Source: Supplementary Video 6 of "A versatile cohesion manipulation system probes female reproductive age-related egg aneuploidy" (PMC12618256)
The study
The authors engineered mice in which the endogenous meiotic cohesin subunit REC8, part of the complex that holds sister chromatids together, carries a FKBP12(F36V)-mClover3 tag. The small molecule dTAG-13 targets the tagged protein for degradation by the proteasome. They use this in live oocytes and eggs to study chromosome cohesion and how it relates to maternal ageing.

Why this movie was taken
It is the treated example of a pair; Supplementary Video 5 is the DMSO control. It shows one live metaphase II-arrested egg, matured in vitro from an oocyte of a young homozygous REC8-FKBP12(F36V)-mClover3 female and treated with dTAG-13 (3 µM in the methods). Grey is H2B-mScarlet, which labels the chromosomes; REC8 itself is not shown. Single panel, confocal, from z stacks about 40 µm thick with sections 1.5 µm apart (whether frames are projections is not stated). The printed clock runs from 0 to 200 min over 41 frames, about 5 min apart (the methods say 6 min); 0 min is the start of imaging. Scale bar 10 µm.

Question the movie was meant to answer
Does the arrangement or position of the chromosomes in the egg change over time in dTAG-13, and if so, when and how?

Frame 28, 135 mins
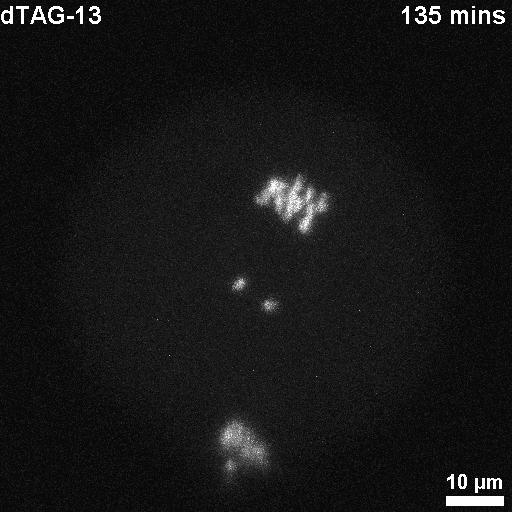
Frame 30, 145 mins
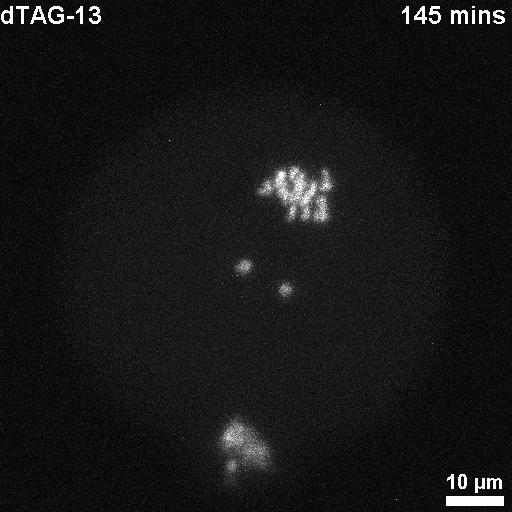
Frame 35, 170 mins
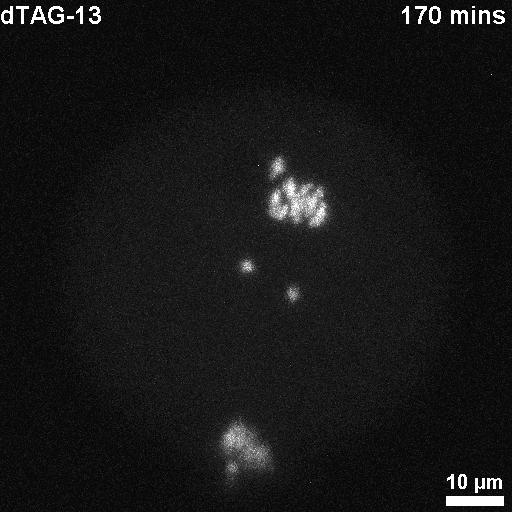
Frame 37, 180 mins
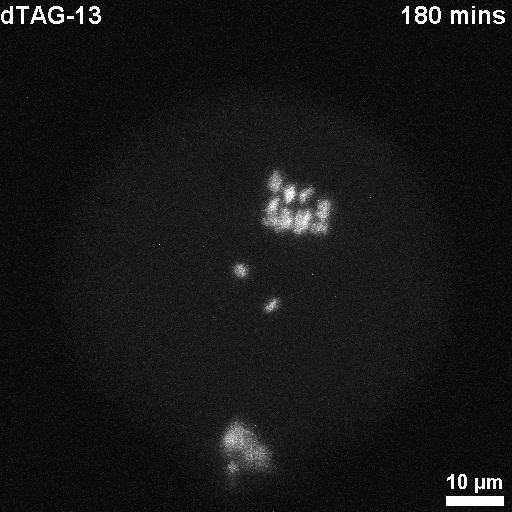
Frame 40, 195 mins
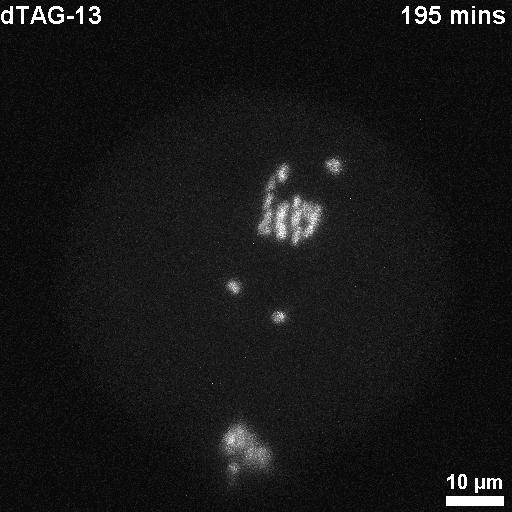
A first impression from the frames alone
A stranded body keeps a nearly fixed distance from the moving plate for 70 min, so it may still be held at a spindle pole. Seen in frames: from 130 to 200 min this body stays about 16 to 18 µm from the plate's centre (my estimate from the close-ups). Over the same time the plate moves about 2 µm away from the polar body and then about 5 µm back toward it. Both reverse direction at about 150 to 165 min, and the polar-body chromatin moves far less. Freely lost chromatin should not follow the plate this way. Inference: the body is probably parked at, or tethered to, the unlabelled pole on that side, which weakens the earlier idea that it left the spindle. If so, it marks where the pole is. Shared cytoplasmic flow could also carry both.

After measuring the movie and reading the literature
Stray chromatids stop near the expected spindle ends
In one mouse egg whose chromatid glue was destroyed, one stray chromatid travelled about 17 µm from the main chromosome group, then stopped and roughly followed the group's later movements, which suggests, without proving, that the unseen spindle still holds it.

In this egg dTAG-13 degrades REC8 and single chromatids leave the metaphase plate. Two remain out on the polar-body side. The reader noticed that one keeps its distance while the plate wanders, and suggested that it is parked at, or tied to, a spindle pole.

The observation holds. From 130 to 200 min this chromatid stays 17.0 ± 0.9 µm from the plate centroid, while the plate moves 2.4 µm away from the polar body and 4.8 µm back; displacements correlate after drift removal (r 0.55, p about 0.004). The weight is modest: one body, 14 steps, 2D, chosen after viewing. The second stray body also follows the plate but its distance is not steadier than chance, so the claim holds for one of two.

The interpretation needs tubulin in the same egg, which was not imaged, and a flow control, which failed because the cytoplasm has no texture. Other movies give mixed evidence. In another dTAG-13 egg, Video 11, two chromatids glide out on opposite sides at the same 0.4 µm/min and stop at 16.6 and 15.5 µm, one for about four hours. This favours a spindle-set stopping place over free drift. But their small movements do not follow the plate (r about 0), and only the lower was borderline steadier than random. In Video 16 outlying bodies lie at 13-17 µm late on; in Video 12, with actin disrupted, mostly at 11-13 µm; in the one DMSO egg none passed 10 µm. What repeats, in 3 tracked bodies of 2 dTAG-13 eggs, is glide-and-stop, not co-movement.

I think this chromatid is still spindle-associated (about 70%, inferred). That it marks the pole is less certain (about 45%): two metaphase II spindles in the paper measure roughly 20-25 µm, putting poles at 10-12.5 µm, and the body lies up to 9 µm off the plate's normal. It may be beyond the pole, or this spindle may be longer.

Most of this is expected. The source places single chromatids on the spindle, and Fig. 4a shows them flanking the plate, without comment; Fig. 6a shows another dTAG-13 egg, with control IgG, where the plate itself dissolves, so parking is not universal. The nearest paper, PMC9858517, already showed microtubule-driven poleward migration and dispersal through the spindle after Rec8 loss. What I did not find reported is the stopping distance and its mismatch with normal spindle length, a small point for tubulin imaging.

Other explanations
1. Held just outside the pole, by residual microtubules or cytoplasmic actin (about 25%; part of the spindle-associated 70% if by microtubules). For: 15-18 µm exceeds the imaged half-spindles; in Video 12, with actin disrupted, bodies sit nearer, at mostly 11-13 µm (one egg). Against: the two spindles are wild-type and without dTAG-13.
2. Shared cytoplasmic movement carrying plate and bodies (about 15-20%). For: both bodies and plate reverse in y near 150-165 min. Against: B1 moves about twice as far as the plate; Video 11 has similar stall distances on opposite sides. The flow test could not be run: cytoplasm has no trackable texture, against r 0.95-0.97 for the polar body as positive control.
3. Free chromatin, constant by chance (about 10%). For: few steps, post hoc choice, and the range test fails in 2 of 4 bodies. Against: B2's p values and the long Video 11 plateaus.
4. Camera or whole-egg drift. Rejected: correlation remains after subtracting the polar body, and the cell outline does not follow the plate (increment r -0.37 and -0.07).
5. Hidden motion in depth. Not excluded from one panel; B2 intensity is fairly steady (10-14.5k).

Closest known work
- PMC9858517 (opened, passages), 2023, cited by the source as its own earlier work. Nearest. Same: after Rec8 Trim-Away in metaphase II mouse eggs, separated chromatids migrate poleward, disperse 'throughout the meiotic spindle', are tracked in 3D from the equator, and are restrained when microtubules are stabilised. Differs: about 62% of misaligned chromatids in control eggs with partial Rec8 loss realign; no stall distance or co-movement with a moving plate in the passages read. What is left as new is only that detail.
- PMC6168270 (opened, passages), fly embryos. Isolated chromatids after cohesin cleavage undergo attachment-detachment cycles, moving rather than parking.
- PMC3149067 (opened, passages), human cells. Chromatids scatter from the plate in prolonged metaphase arrest, spindle defects following.
- PMC11888391 (preprint of the source). Search listing only, not opened.

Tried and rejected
Drift subtraction did not remove the co-movement. Cytoplasmic flow matching failed for lack of texture; the higher late values probably come from B2 entering the box. Step-by-step co-movement did not repeat in Video 11 (r -0.03 and -0.07), nor did its two opposite bodies move together (r -0.03); the polar body there is at the frame edge and its centroid drifts 5 µm in x, so sensitivity is lower. The steadier-than-random test failed for B1 (p 0.27-0.29), the Video 11 upper body (p 0.57-0.91) and the B1-B2 midpoint (p 0.11). A single common stall distance across eggs was rejected: Video 12 plateaus nearer 11-13 µm. One 30 µm value in one Video 16 frame was not traced. Plate orientation at frames 40-41 was ignored as unreliable.

